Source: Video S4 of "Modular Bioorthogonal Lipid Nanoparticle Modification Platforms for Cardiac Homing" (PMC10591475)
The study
The authors coat lipid nanoparticles (LNPs) with two-part membrane-binding proteins joined by SpyCatcher/SpyTag chemistry, some carrying the fibronectin-binding bacterial protein CshA, and test how the particles interact with cultured cells and zebrafish larvae.

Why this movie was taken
It is part of the shear-stress tests. Mouse C2C12 myoblasts (250,000 cells) adhered in a flow channel had first received 1:3-LNPs, whose coat is a GFP-SpyCatcher membrane anchor coupled to mCherry-SpyTag, without CshA (designed as a control). This movie follows that application, while 25 mL of plain culture medium (DMEM) flows at 2 dyn for 15 min. Wide-field live imaging, single panel; the frame interval is not stated. By the matching figure, green is GFP (anchor), red is mCherry and blue is Hoechst 33342 (nuclei); a transmitted-light layer seems to be overlaid. A scale bar is drawn without a value.

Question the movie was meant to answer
During medium flow after particle application, is green or red signal seen with the cells, where is it, and do signal or cells change over time?

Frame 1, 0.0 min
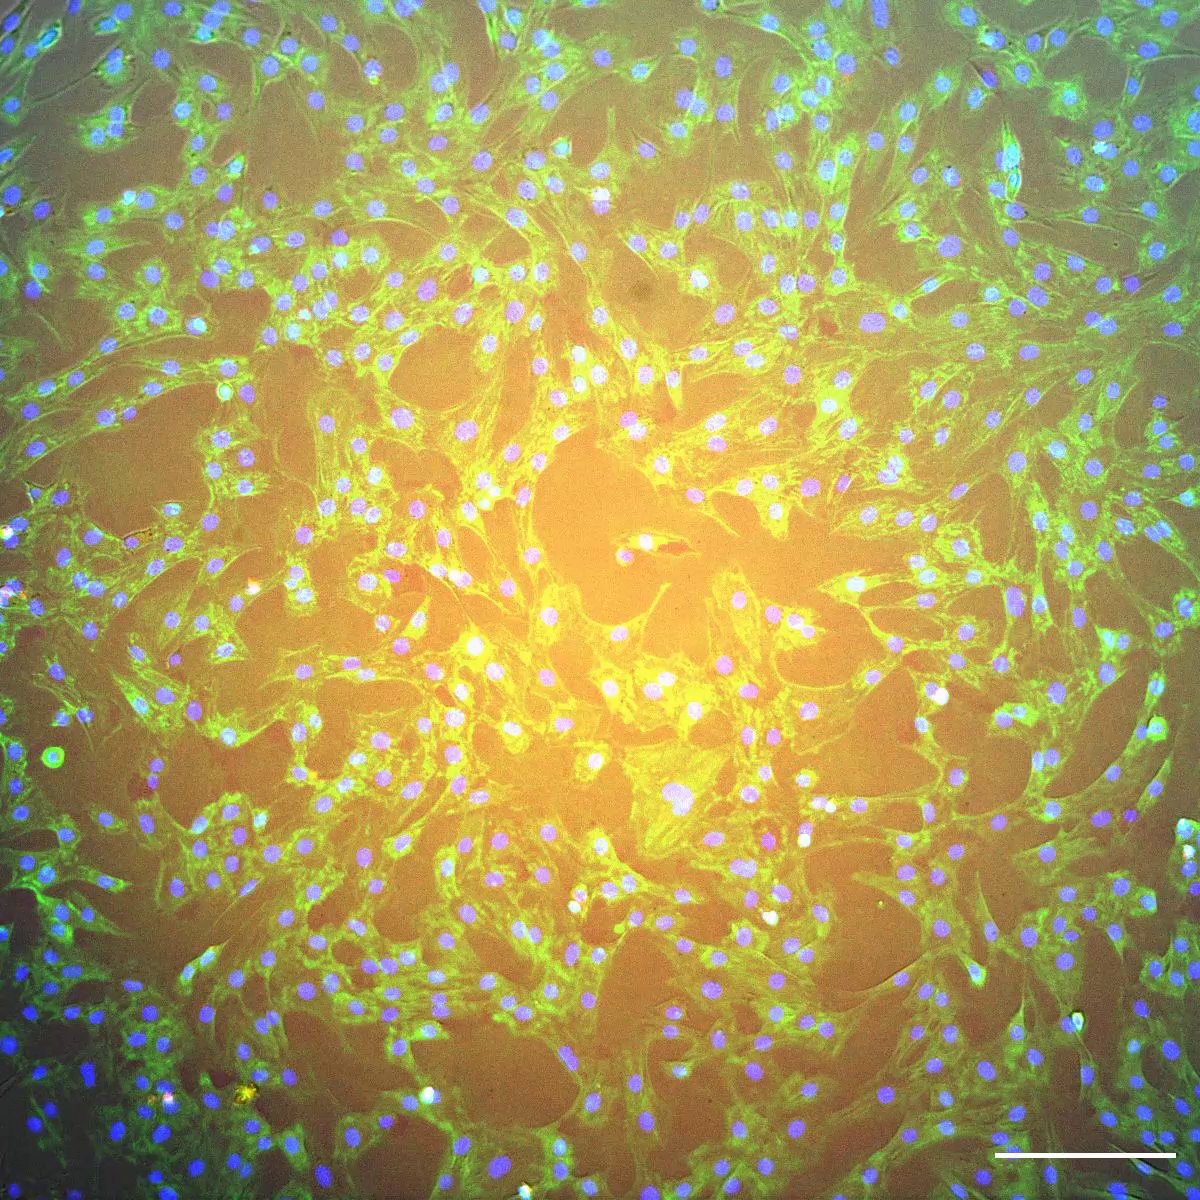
C2C12 myoblasts are proliferating muscle precursors that grip the channel floor through integrin adhesions and stress fibres, which let spread cells withstand gentle shear. Here they form a healthy-looking, subconfluent network: spindle-shaped and broadly spread cells touch through long processes around bare gaps, and nearly all have smooth oval, Hoechst-stained nuclei. One very large, flat cell has a lobed or paired nucleus, perhaps from failed division or early fusion. A few small, bright, rounded cells are probably dividing or dying, and are likely the most weakly attached.

The particles have already been applied. Their GFP anchor inserts in the lipid surface and SpyTag locks mCherry to it covalently, but without CshA they lack the fibronectin-binding adhesin. Medium flow now tests whether anything held nonspecifically washes away.

At the start, GFP-channel signal follows almost every cell, filling bodies and processes with a grainy, streaked texture and sparing the gaps. That could be bound or internalised particles, anchor transferred to cell membranes, or autofluorescence at high display gain; this frame cannot separate them. The mCherry-channel glow covers cells and gaps alike and peaks centrally, so it is mostly uneven background and does not show cell-bound mCherry.

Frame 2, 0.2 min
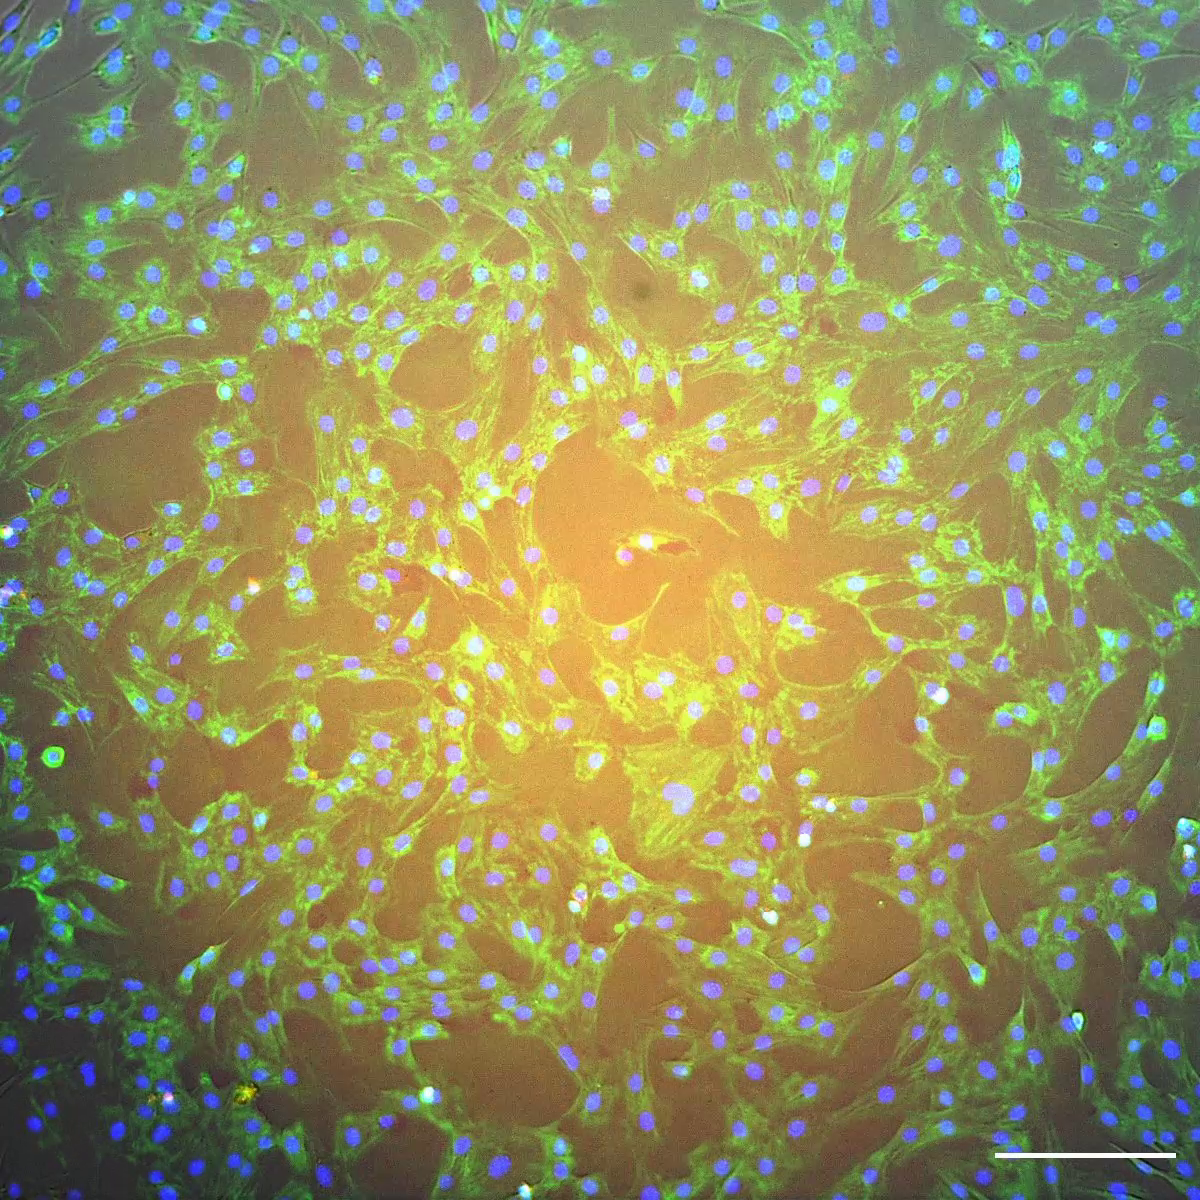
The myoblasts hold on while a diffuse, mCherry-rich glow around them fades. The drop affects bare gaps and cells alike, so nothing is seen leaving cell membranes. It is also nearly the same size over dim and bright parts of the floor, sparing only the darkest margins, and the GFP-channel contrast between cells and floor hardly changes. Coat or particles washed out of the medium should fade in proportion to the local glow, most where it is brightest; an even step better fits a shift in the display's baseline. Some loss of free material left from the application cannot be excluded, but this step is not evidence for it. The centre of the mCherry channel was saturated in the first frame, so weak cell-bound mCherry could have been hidden there.

The GFP-channel signal still follows cell bodies and processes, with its grain and streaks intact. Whatever produces it is cell-associated and not quickly rinsed off, though autofluorescence remains possible. Spread cells, including the giant one, keep their outlines, and even the small rounded cells stay put, so this shear has not yet visibly broken adhesions.

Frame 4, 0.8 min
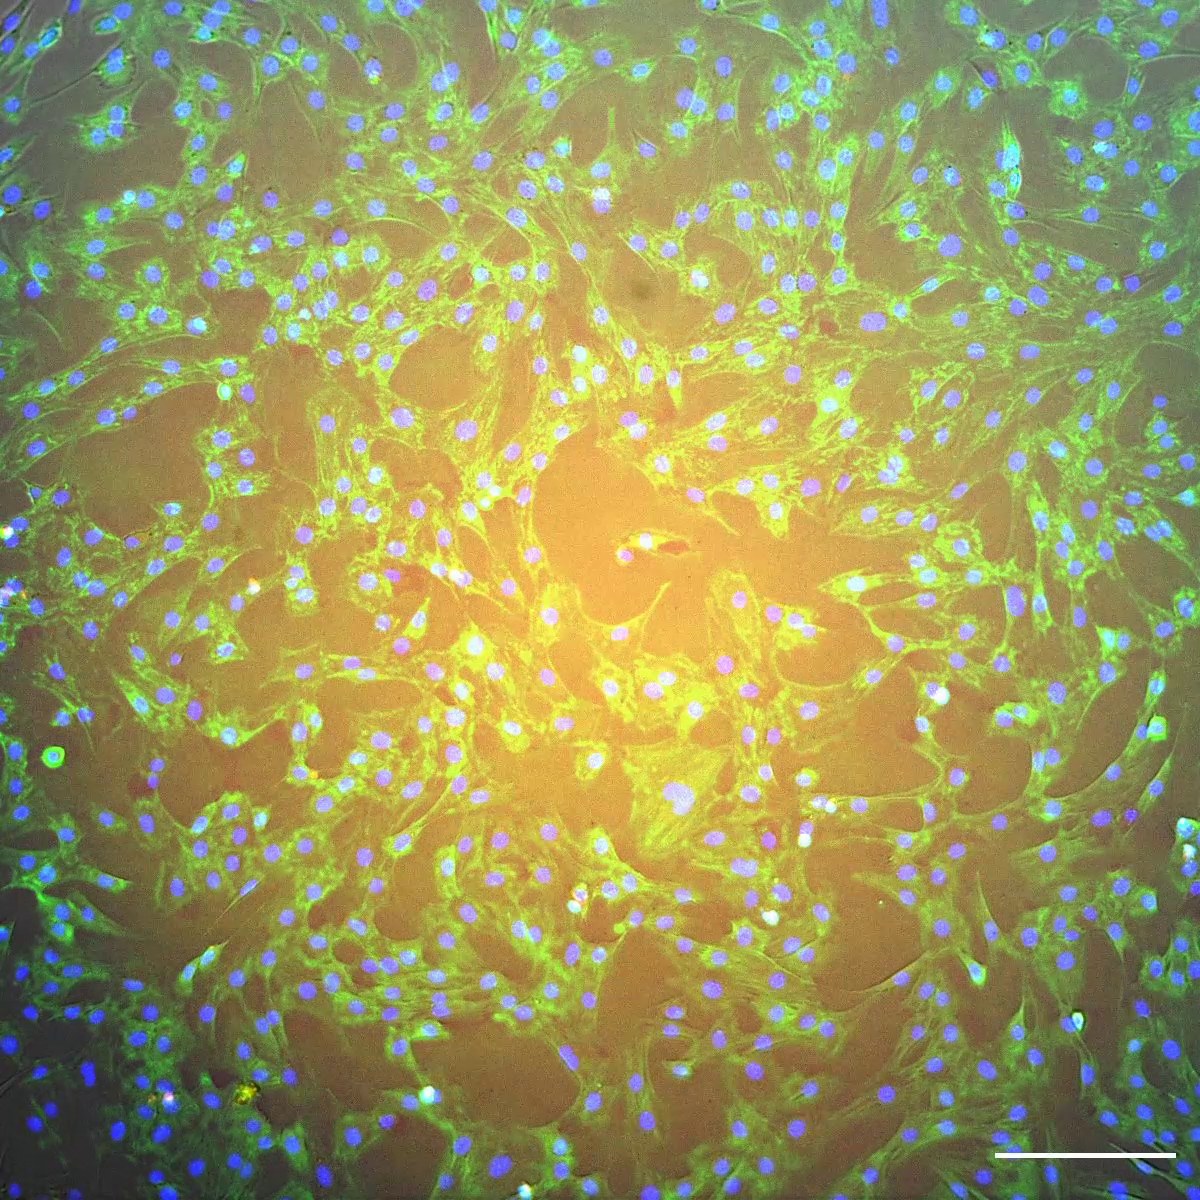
The myoblast layer keeps its hold and shape under flow, and no binding or release of particles can be read from this interval. The diffuse glow, still low at 0.5 min, has risen again by 0.8 min, over bare gaps and cells together. Steady washout or bleaching would not reverse like this. The rise again adds a nearly even step to the floor and leaves the contrast between cells and floor unchanged, so a fluctuating display baseline is more likely than brighter illumination, longer exposure or a pulse of fluorescent medium.

The GFP-channel signal looks brighter along with the background, but its grain and streaks keep the same arrangement in the same cells, so this is not evidence of new uptake. mCherry still shows no clear pattern following the cells. The giant cell stays spread, and the small rounded cells remain in place, so even the probably weakest attachments are holding.

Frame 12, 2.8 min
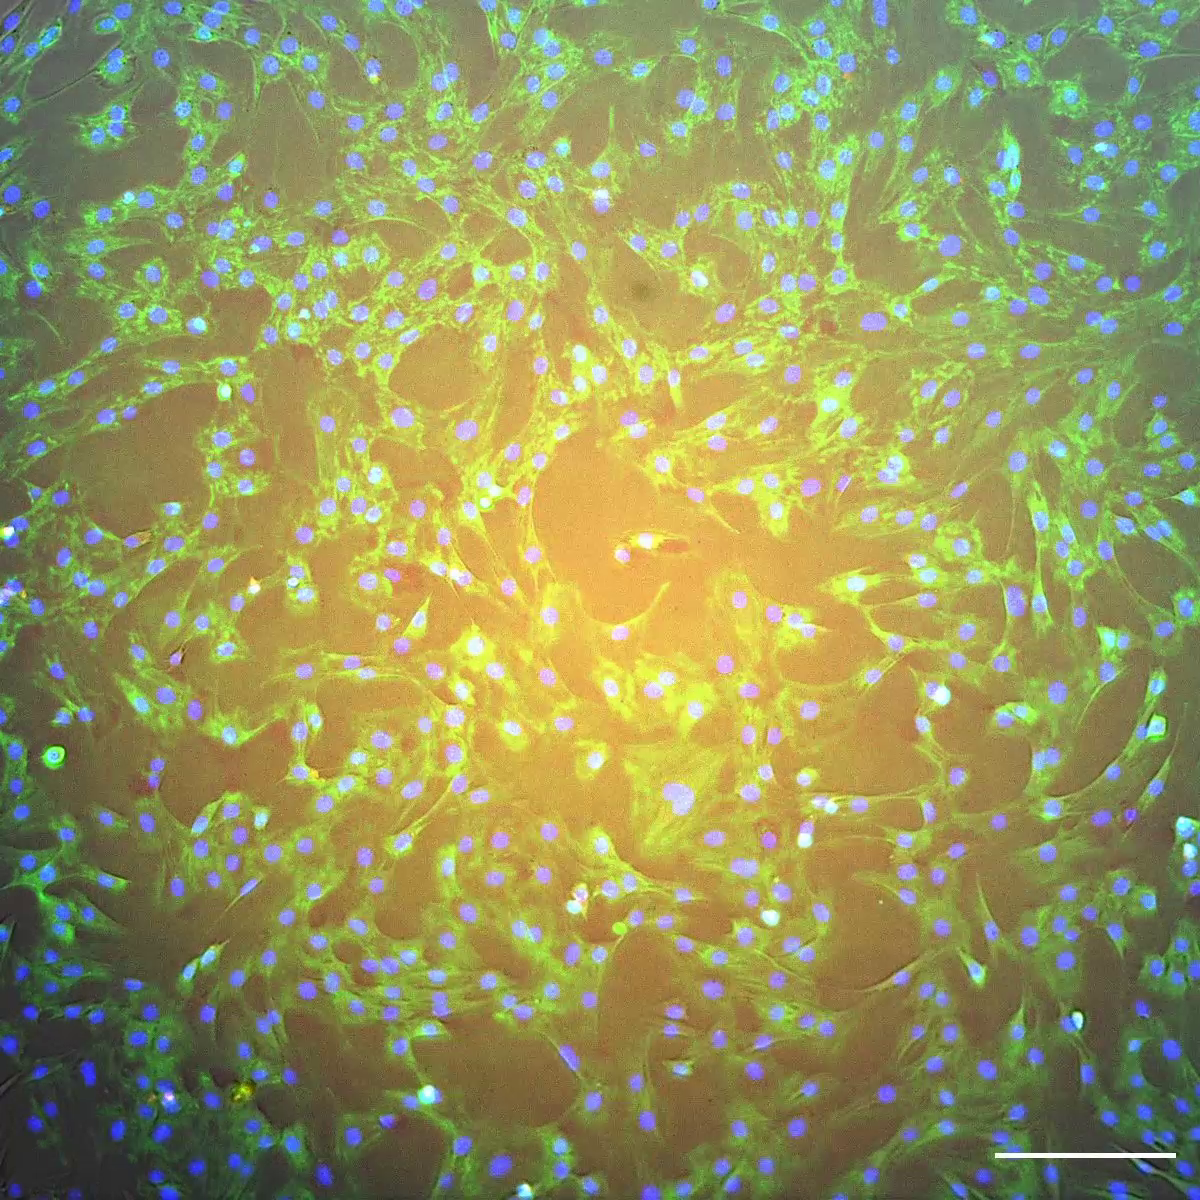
The C2C12 layer resists the flow without visible remodelling: neighbouring cells keep their contacts, the giant cell stays spread around its lobed nucleus, and the small bright rounded cells remain in place. Two more minutes of shear have therefore not visibly broken even the attachments I guessed were weakest. Crawling or retraction would probably be too slow to show yet.

The cell-associated GFP-channel signal also persists in the same bodies and processes, with no obvious new puncta or stripped cells. That fits material held in or on the cells, but intrinsic autofluorescence would persist just as well, so retention of the anchor is still unproven.

The diffuse mCherry-channel glow strengthens until about 1.8 min, then eases, again over gaps and cells together. This repeated rise and fall further weakens progressive washout and favours fluctuating background or display. A few small reddish patches near cells stay put, too sparse to show general mCherry binding.

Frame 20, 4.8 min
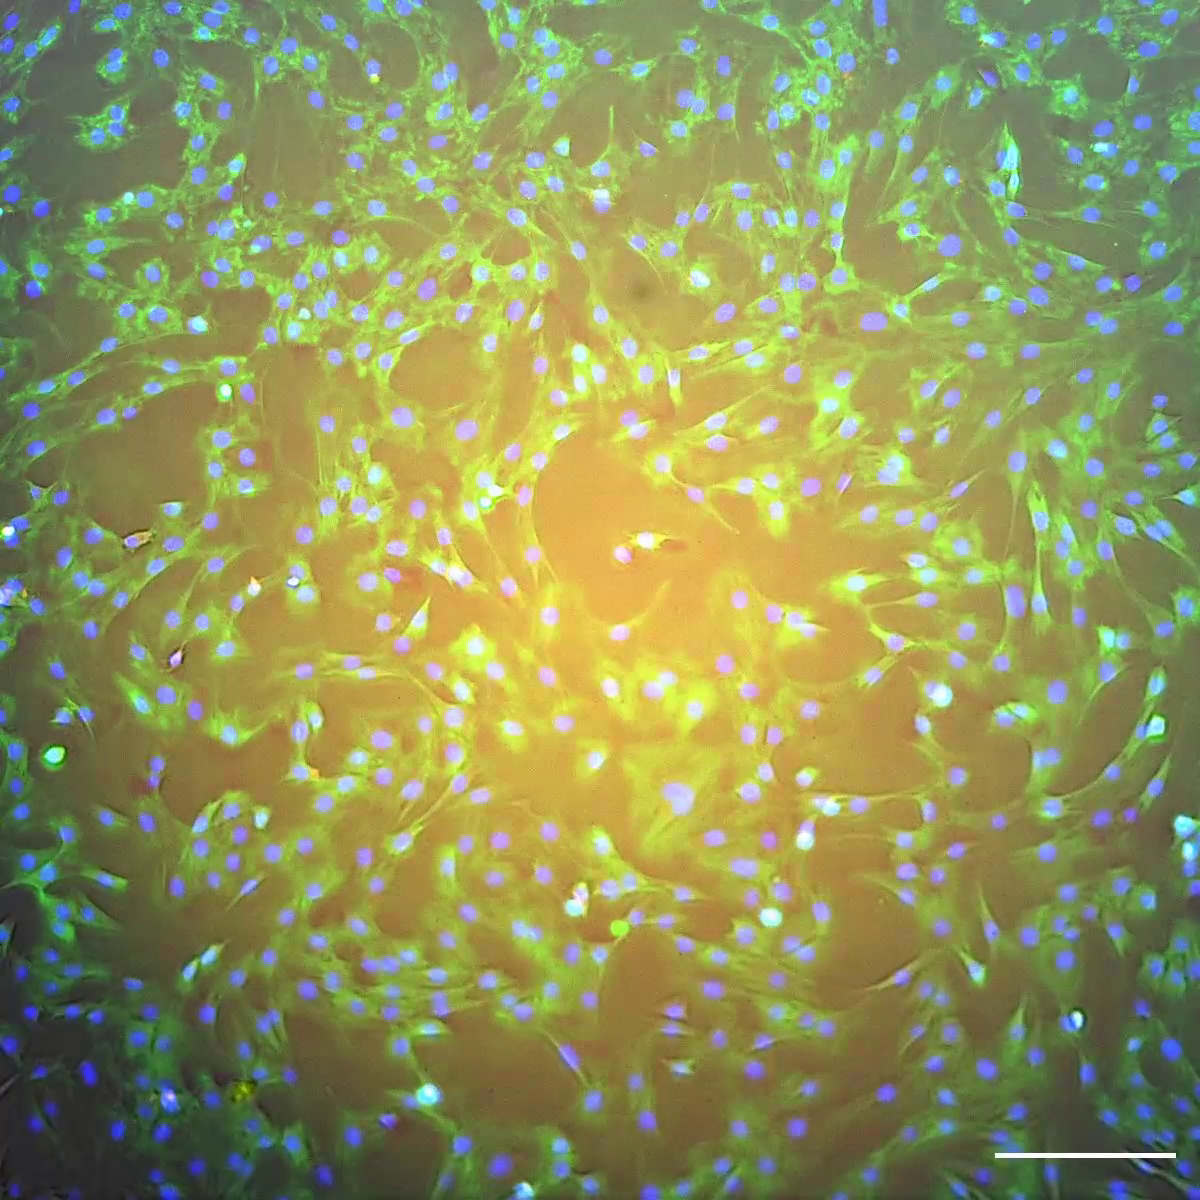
The myoblasts keep their grip and contacts through another two minutes of flow, with nuclei, long processes and the giant cell all in place, so their adhesions still outmatch this shear. A few small, Hoechst-stained cells at gap edges left of the central bare area become gradually brighter and more sharply outlined, clearly so by about 4.0 min. They could be starting to round up as their attachments loosen, but other small rounded cells also change appearance without moving, so a shift in focal plane is at least as likely.

The GFP-channel signal still fills the same bodies and processes, but its fine grain and streaks soften. The softening began gradually in the lower cells from about 2 min and now spreads across the centre, and the contrast between cells and floor falls with it. Because nuclei and outlines blur too, this is probably a slow drift out of focus and should not be read as particles washing off or being internalised. The mCherry-channel haze still spans cells and gaps, so there remains no clear cell-bound mCherry.

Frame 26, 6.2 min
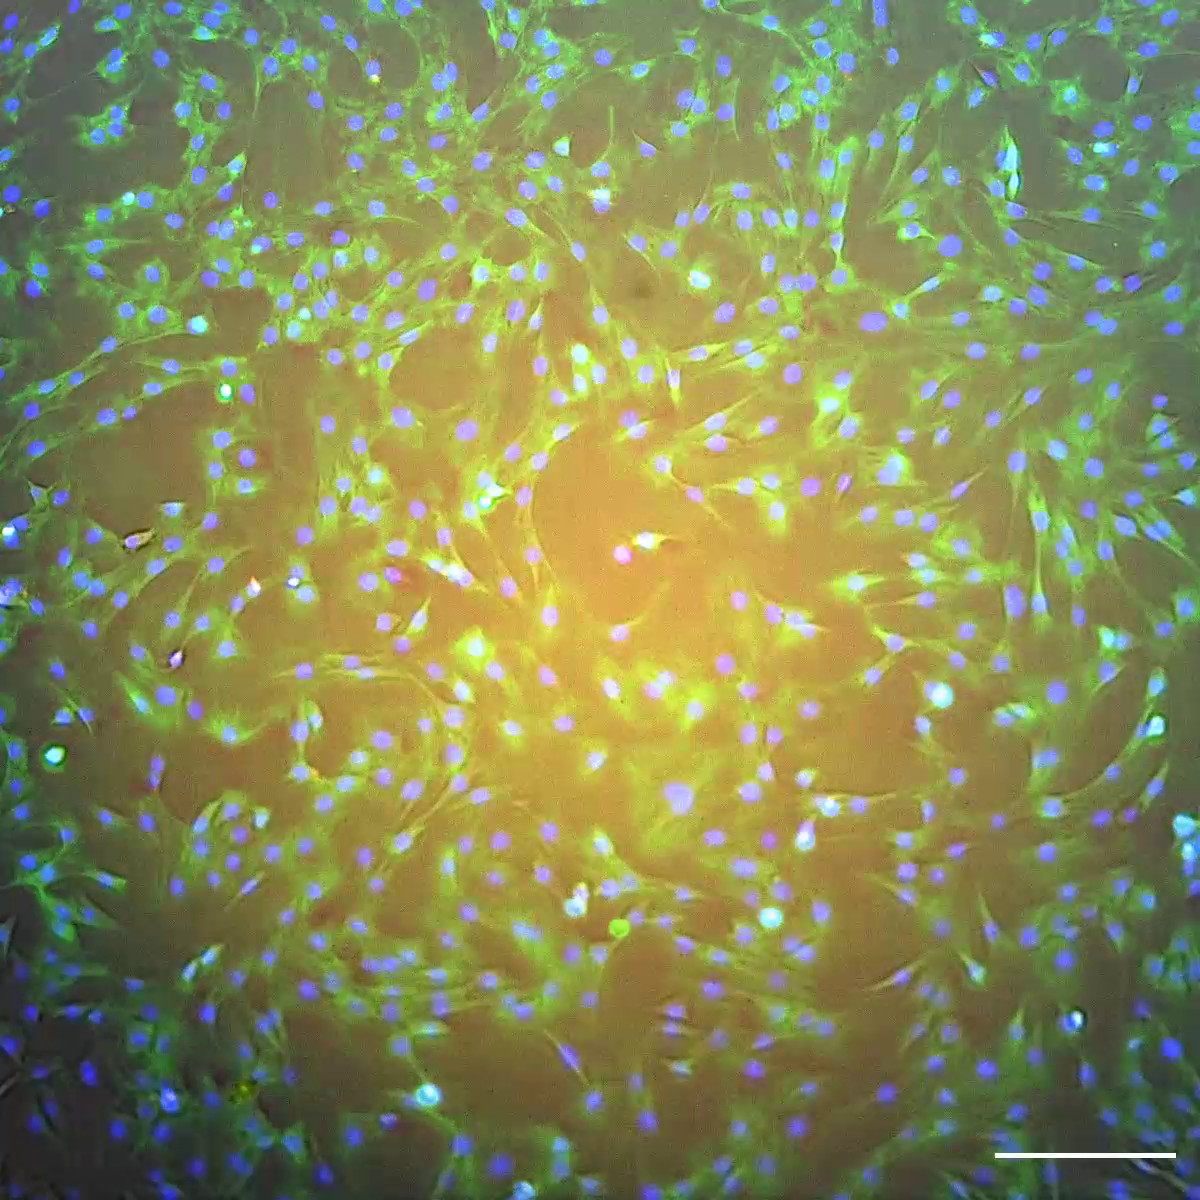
The C2C12 layer holds under continued flow with no visible change: cells keep their contacts and processes, and the giant cell stays spread. The small gap-edge cell that turned bright earlier is still attached and has not clearly rounded further. That favours a focal shift over progressive loss of adhesion, although slow rounding is not excluded.

The GFP-channel signal keeps its distribution in the same cells. By 6.2 min it dims modestly over cells and floor together. The mCherry-channel haze steps down at 5.0 min, recovers only slightly by 5.5 min, and then falls again, likewise over cells and floor. Coat leaving membranes would darken the cells relative to the floor; that contrast does ease, but nuclei keep blurring in step with it, so continued focus drift is the likelier cause and release of anchor is not shown.

A compact, round GFP-channel body beside the lower gap shows no evident Hoechst-stained nucleus and stays put. It may be a cell fragment or clumped particles. A speckled patch near the lower-left cells, with signal in both the GFP and mCherry channels, also remains; it could be a coat-bearing deposit or autofluorescent debris. Such rare spots do not show general binding to myoblasts.

